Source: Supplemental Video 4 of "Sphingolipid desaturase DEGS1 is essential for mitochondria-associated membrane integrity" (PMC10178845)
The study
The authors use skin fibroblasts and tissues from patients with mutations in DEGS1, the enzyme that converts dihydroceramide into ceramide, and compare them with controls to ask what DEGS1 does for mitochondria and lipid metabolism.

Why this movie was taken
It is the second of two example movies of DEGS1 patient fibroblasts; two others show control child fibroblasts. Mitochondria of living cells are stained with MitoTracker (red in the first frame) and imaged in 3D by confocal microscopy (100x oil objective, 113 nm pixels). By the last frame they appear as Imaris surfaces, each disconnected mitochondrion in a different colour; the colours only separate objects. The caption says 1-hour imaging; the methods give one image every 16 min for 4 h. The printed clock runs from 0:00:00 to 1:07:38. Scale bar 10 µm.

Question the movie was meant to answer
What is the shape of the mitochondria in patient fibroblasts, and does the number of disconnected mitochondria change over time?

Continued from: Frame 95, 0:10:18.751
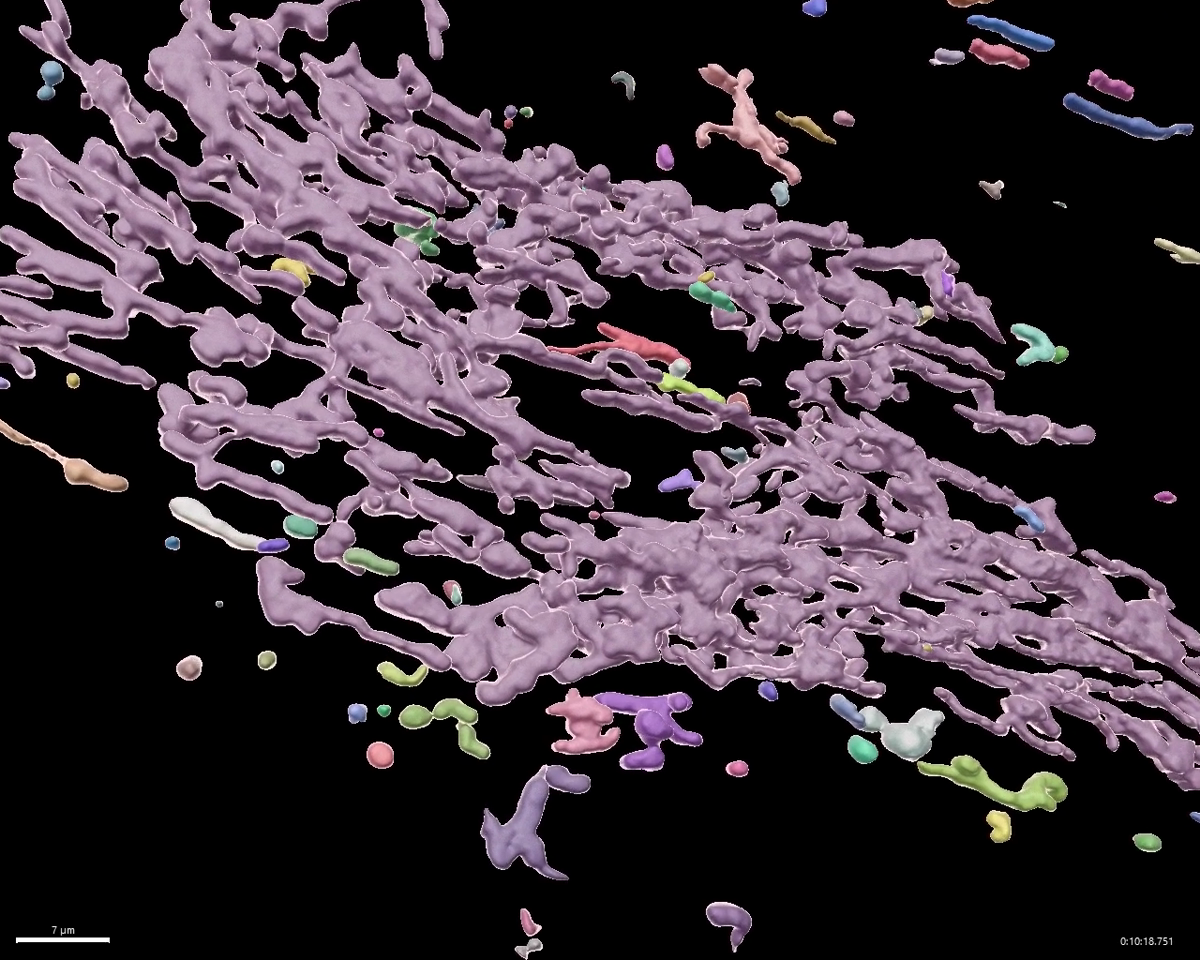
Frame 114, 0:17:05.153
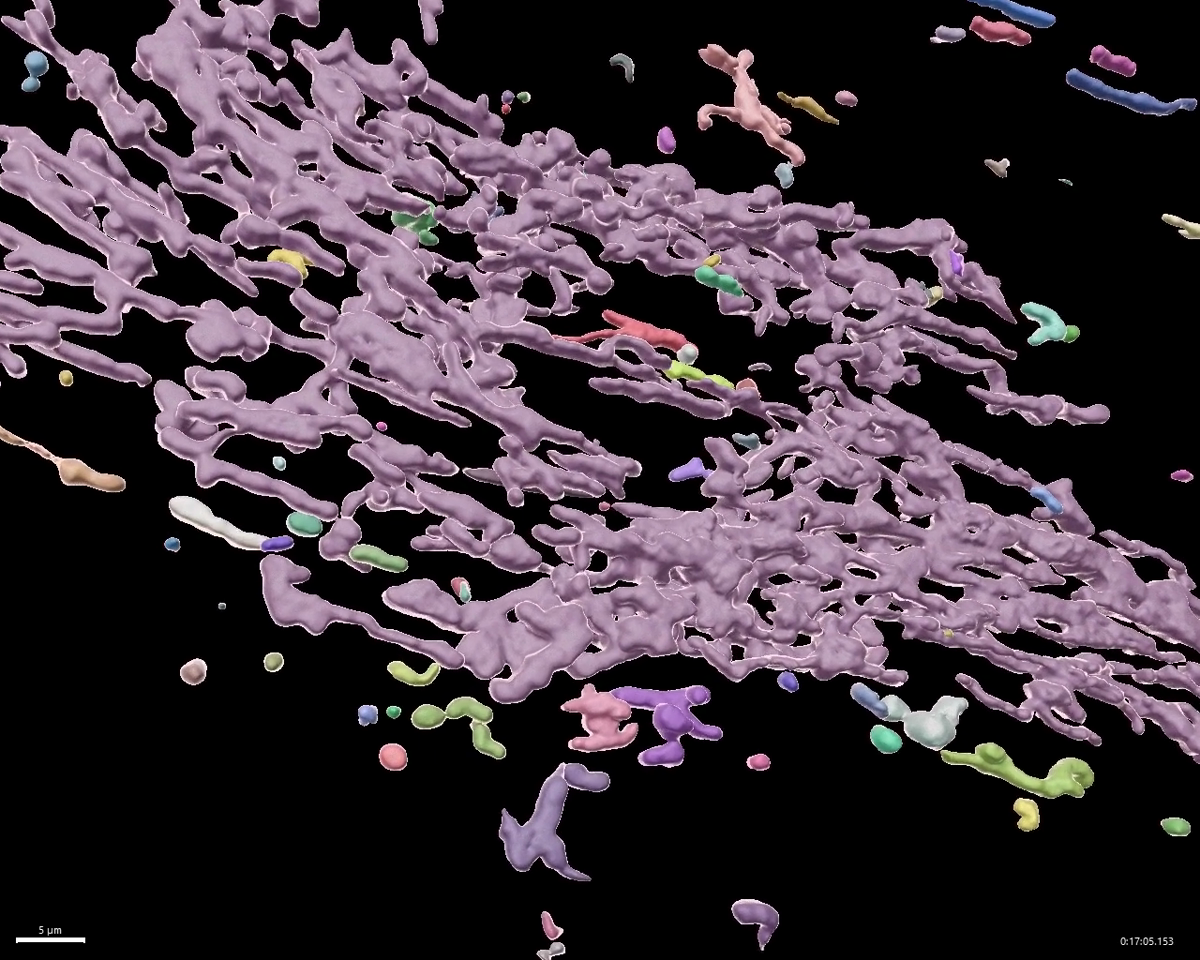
The patient's mitochondria still show no biological change, although the clock has now passed the reported 16-minute sampling interval. The separate rod lodged against the reticulum near the left cell's tapering end keeps its position and contacts, the mesh around it keeps its bridges and gaps, and the forked piece outside keeps its arms. Only the view turns and enlarges slightly.

This qualifies the earlier explanation: one held volume is still likely, but its replacement has not come at exactly 16 minutes, so the true spacing may be longer or the clock may not be tied precisely to the volume shown. Seventeen minutes of real immobility is much less likely, since even mitochondria impaired in fusion or fission usually drift and bend in living fibroblasts. The unchanged connectivity is thus not evidence of balanced fission and fusion, and dividing later changes by the printed time could give a misleading rate.

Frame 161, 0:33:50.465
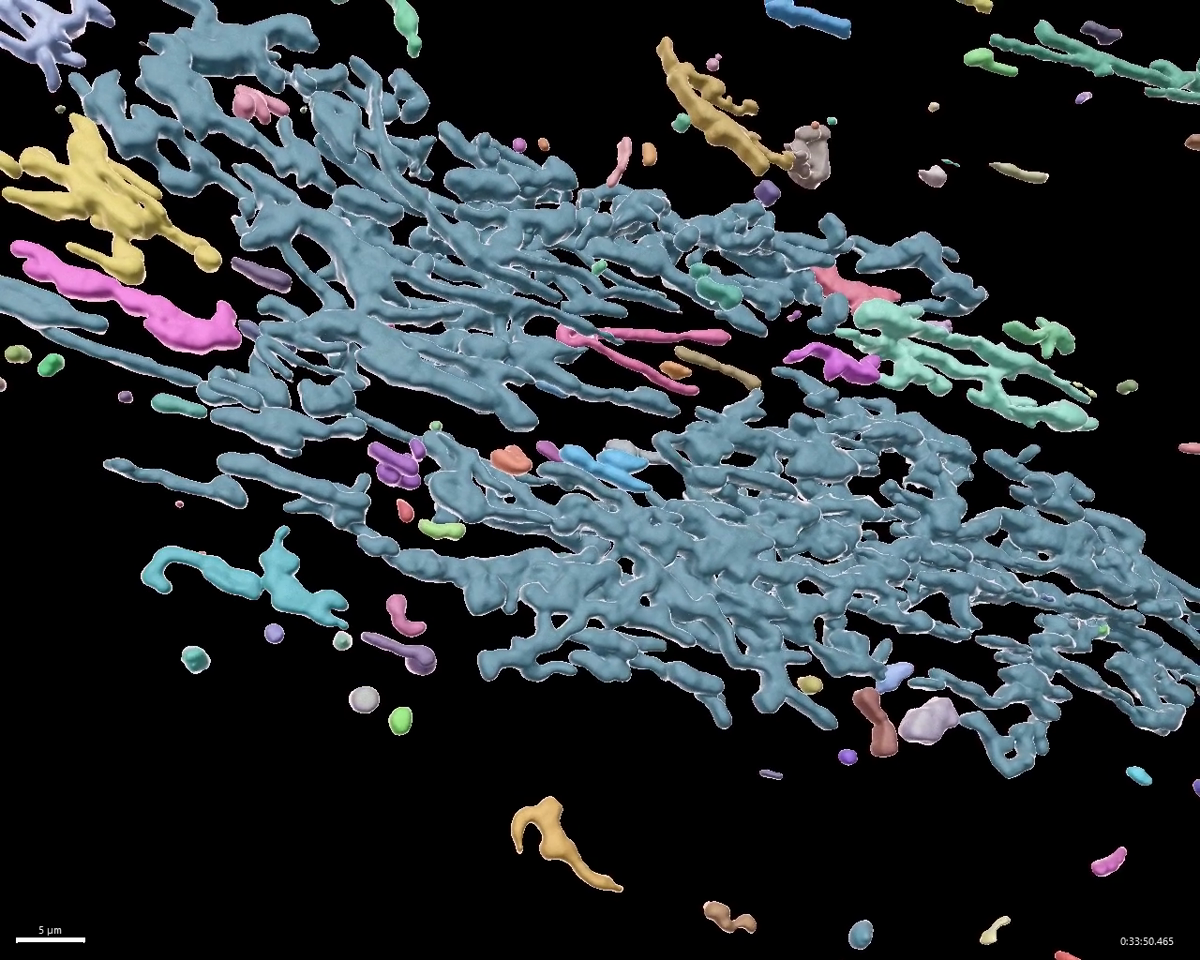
The patient's mitochondria have now been sampled again, and the left cell's network has remodelled while remaining mostly one reticulum. The new volume replaces the old one between 17:05 and 17:26 and is then held unchanged to 33:50, supporting held volumes and a spacing near 17 minutes.

The long parallel layout, the gap over the nucleus and the dense tapering end persist, probably because microtubules and cell shape guide the tubules. Their connections differ: a branched mesh flanking the nucleus and a many-armed cluster on the side away from the tapering end, both in regions previously joined to the reticulum, are now separate. A few cuts at narrow bridges could release such large pieces, although dimmer stain could also break thin bridges in the segmentation.

The two branched pieces just outside the mesh are no longer recognisable there; they may have fused with it, moved or been reshaped. Between this cell and its neighbour, where only separate rods lay before, a branched mitochondrion of parallel, joined strands has appeared. Rods may have fused there, or the piece may have moved in along microtubules. Thus exchange probably runs both ways, but individual fission and fusion events, and any DEGS1 effect, remain unseen.

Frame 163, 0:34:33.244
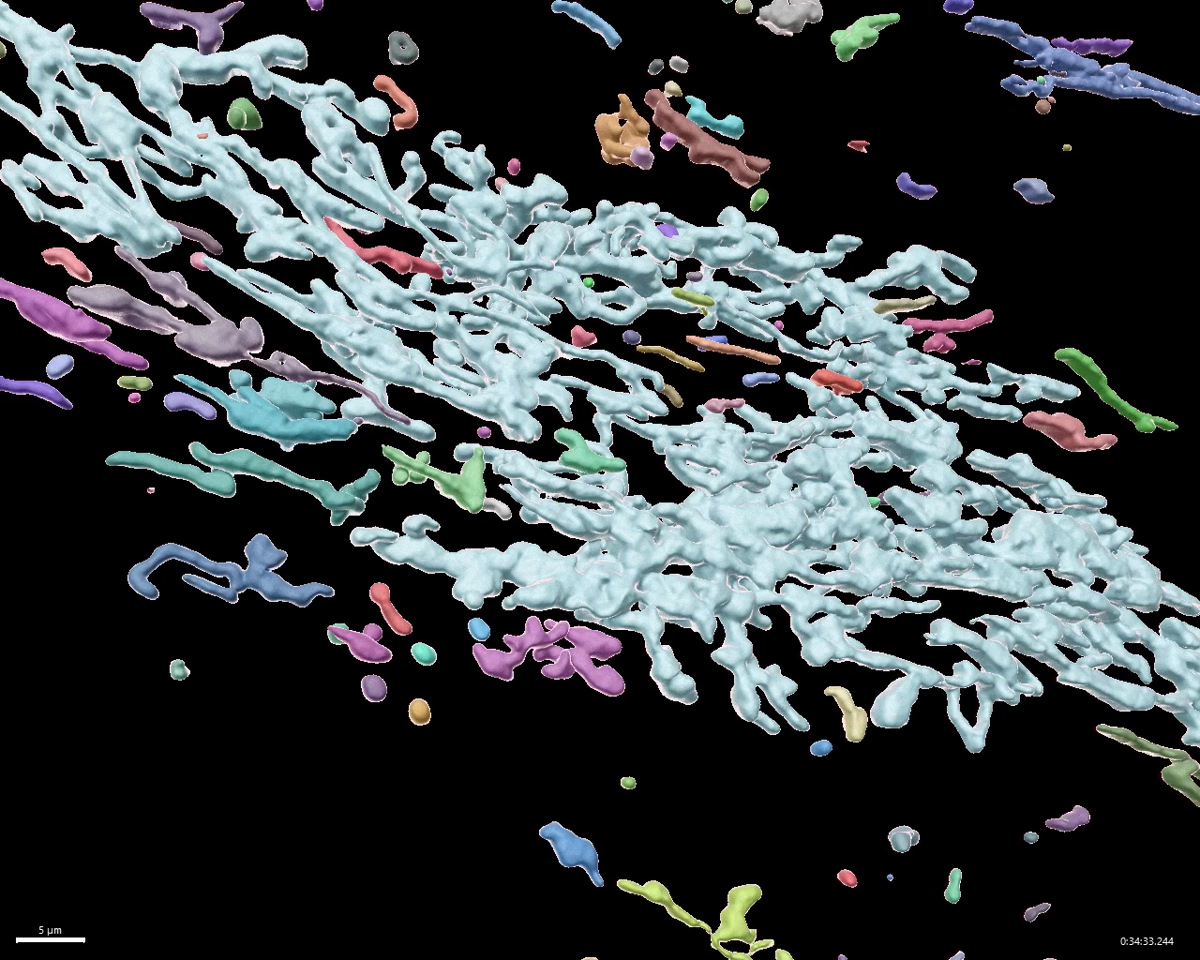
The left cell's reticulum has both gained and lost pieces since the last sample, while staying one dominant network. The new volume appears between 34:12 and 34:33, about 17 minutes after the last, so this is a net change over that spacing rather than a burst lasting seconds.

The branched mesh flanking the nucleus and the sites once held by the many-armed cluster are again scored as reticulum, so their earlier separation was not lasting fragmentation. A swollen piece at the cell edge is now joined too. Meanwhile, strands along the opposite flank and a branched patch near the curled mitochondrion are newly separate. The curled piece itself persists with its hook, so some detached mitochondria probably last for at least a sampling interval.

Such two-way exchange fits working fusion and fission in these DEGS1-deficient cells, probably at a few thin bridges. Bridges hovering near the segmentation threshold could mimic it, and may also explain the more filled-in tapering end.

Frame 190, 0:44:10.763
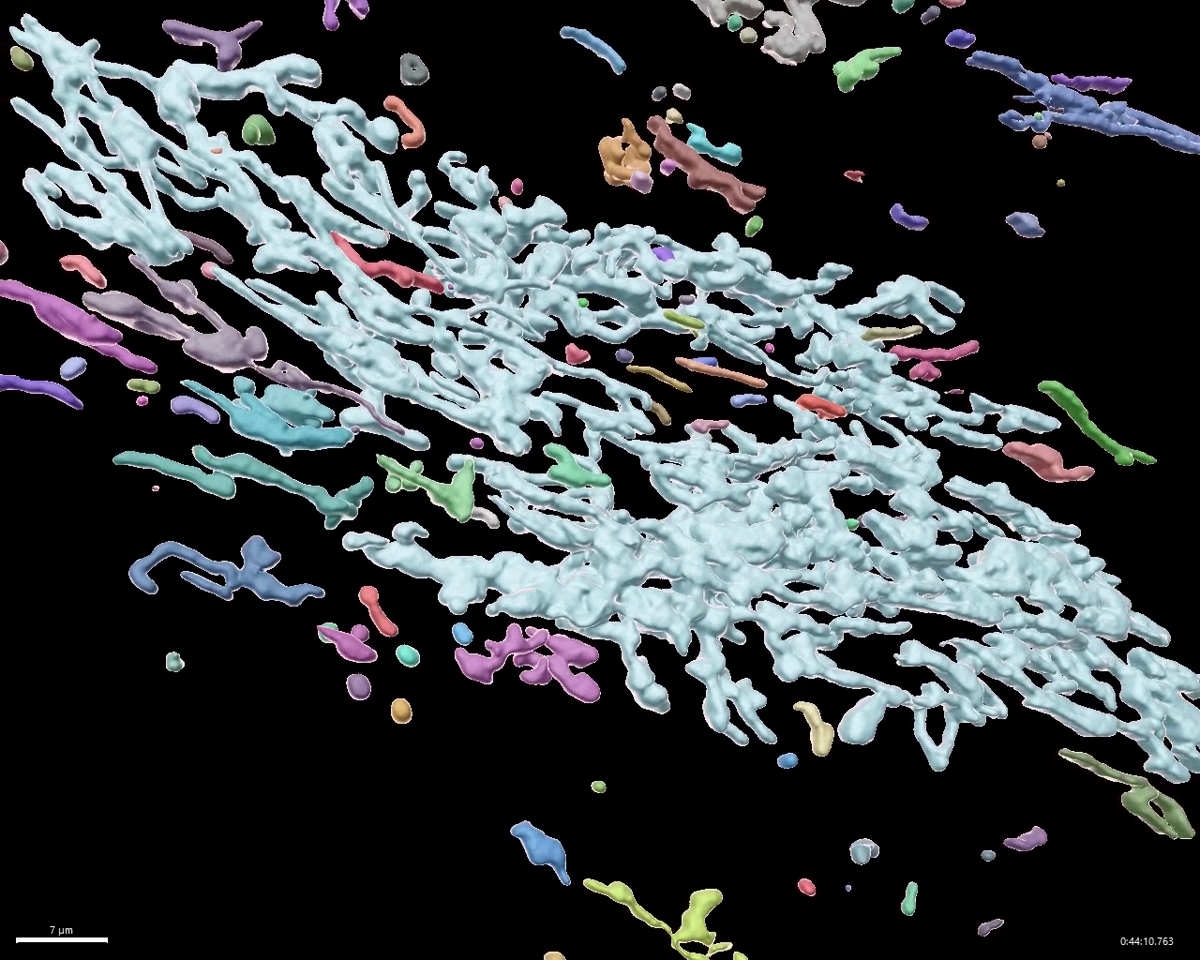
The patient's mitochondria show no biological change from 34:33 to 44:10. Through nearly ten minutes the left cell's reticulum keeps the same bridges and gaps, the hooked piece keeps its curl, and the newly separate strands along the flank stay in place while only the view turns and widens slightly. One volume is again being held, so this says nothing about slowed dynamics in DEGS1 deficiency or about how long the recent joins and separations last.

The held volume does show where connectivity is most fragile. Along one margin, free-ended branches extend from the dense mesh, and the swollen piece counted as joined meets it only at a narrow contact. A single fission at such a neck would release a separate mitochondrion, whereas the looped interior could probably lose several bridges without adding to the count. A narrow contact could equally be two touching mitochondria merged by the segmentation, so the next volume is needed to test it.

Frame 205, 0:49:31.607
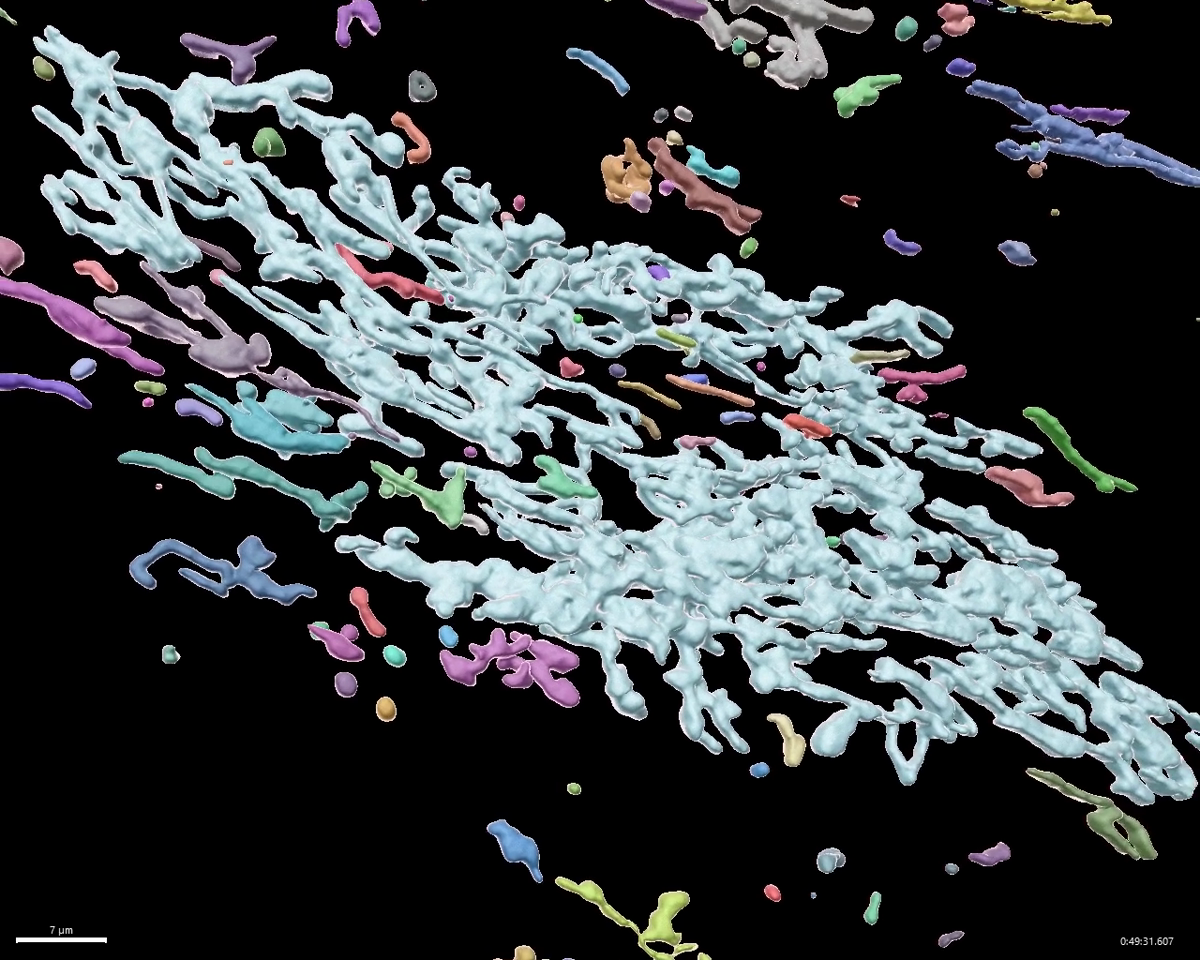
The patient's mitochondria show no biological change up to 49:31: the bridges and gaps of the tapering end, the narrow contact holding the swollen piece, and the detached pieces all keep their form while the view turns and widens slightly. This fits one volume held since about 34:33, with the next due near 51 minutes if the roughly 17-minute spacing holds.

The held volume does show that loops are not confined to the main reticulum. A separate mitochondrion beside the tapering end has a closed loop with a long tail, and the reticulum's margin carries a similar small loop. A tubule can form such a loop when its tip fuses with its own side or two branches fuse, so these shapes would fit continuing fusion. Ring-shaped mitochondria also appear in other cells under oxidative or uncoupling stress, and closely folded tubules could be merged by the segmentation, so the loops alone do not indicate a DEGS1 effect.

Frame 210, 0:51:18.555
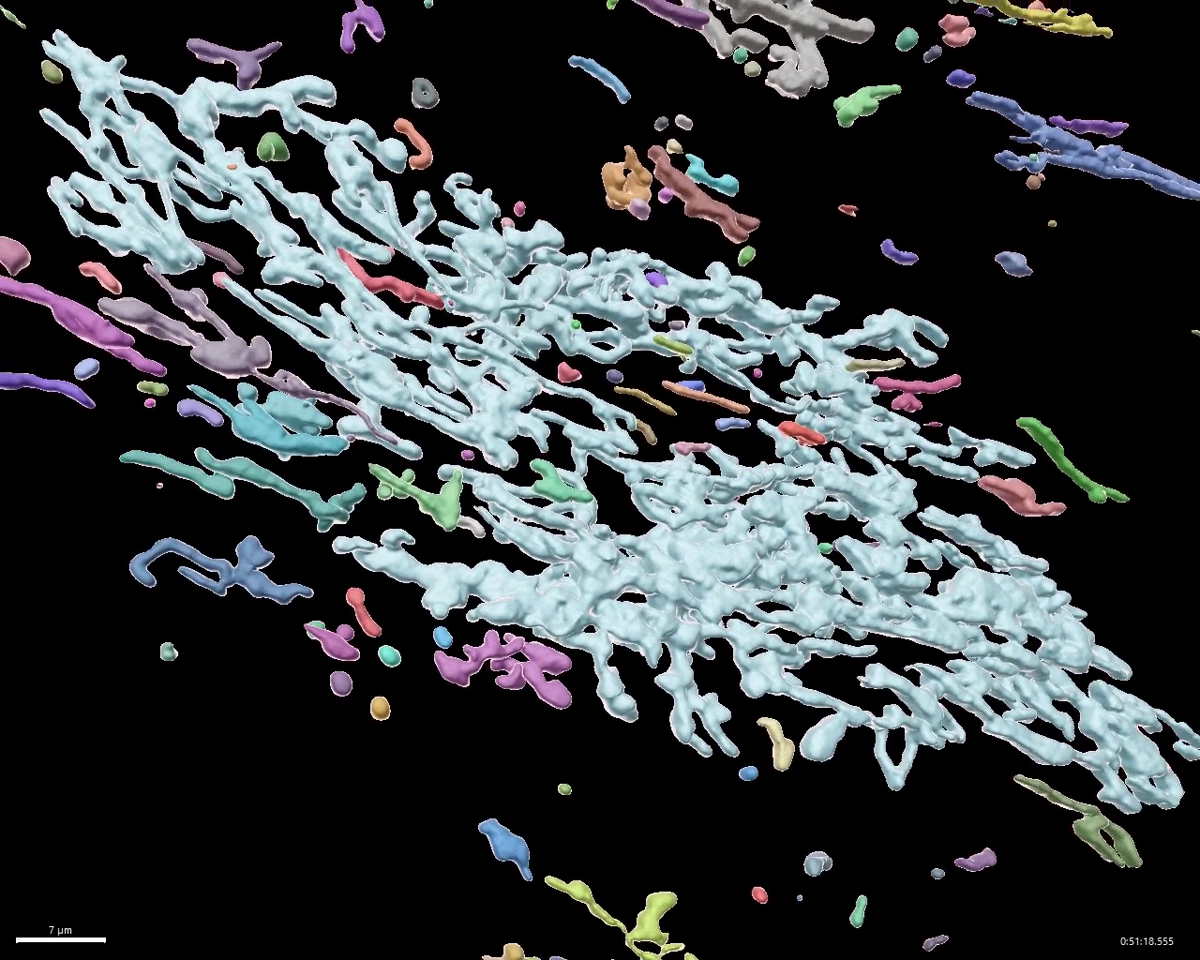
The patient's mitochondria show no biological change up to 51:18: the swollen piece keeps its narrow contact with the reticulum, and the looped mitochondrion beside the tapering end keeps its ring and tail while the view turns slightly. The same volume is still held, and it is not yet clearly overdue, since the last replacement came between 34:12 and 34:33. The joins and separations seen then remain untested.

The held volume does suggest why some pieces stay apart. In the gap that probably marks the nucleus, several thin, short mitochondria are separate yet lie along the same axis as the surrounding tubules, so they probably follow the same microtubule tracks through the thin space above or below the nucleus. With few neighbours there, a fragment would meet fusion partners less often than one in the dense mesh. Alternatively, dim, thin tubules may have been broken up by the segmentation.

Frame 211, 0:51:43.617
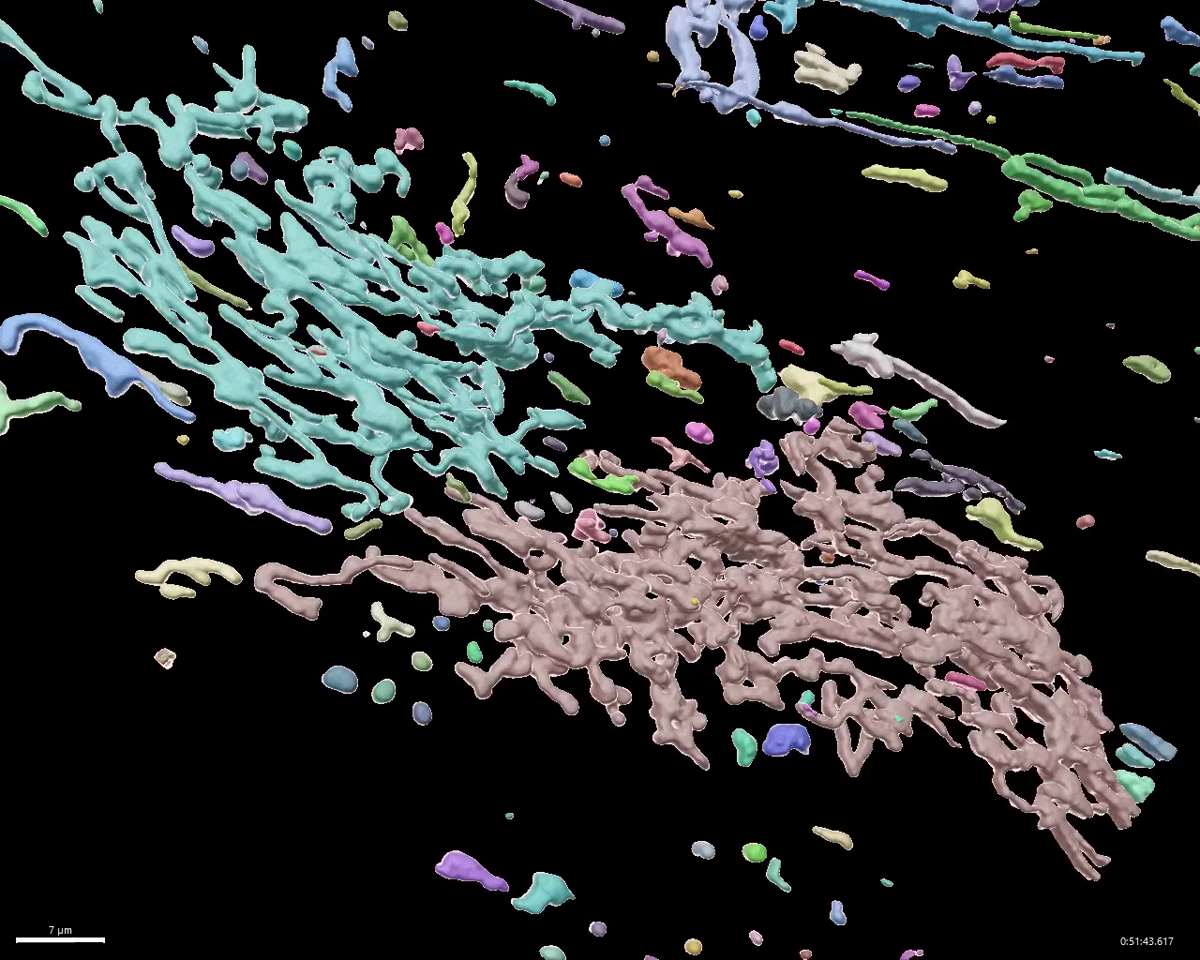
The left cell's dominant reticulum is now scored as two large networks, one on each side of the gap that probably marks the nucleus. The new volume, appearing between 51:18 and 51:43, confirms the roughly 17-minute spacing, so this is a net change rather than a split lasting seconds.

The separation runs where few bridges were available: strands beside the nucleus no longer span the gap, and one flank ends in a cluster of short pieces. Both halves stay long, branched and looped, so losing a few links, probably by fission or retraction, could divide the network. Smaller losses accompany the split, however: in matched views, separate pieces larger than about 2 µm² rise from just under 60 to about 75. A rounded piece near the earlier narrow contact is among them, probably the swollen one released, while some branches along the opposite margin seem to have rejoined.

Fading MitoTracker could also break thin tubules in the segmentation. The total projected surface falls by about a tenth between these two volumes, which would fit dimming, thinning or loss of the sparse strands over the nucleus. Cutting the giant network adds only one object yet drops its largest member from about three quarters of the projected surface to about two fifths, so the count alone understates this loss of connectivity.

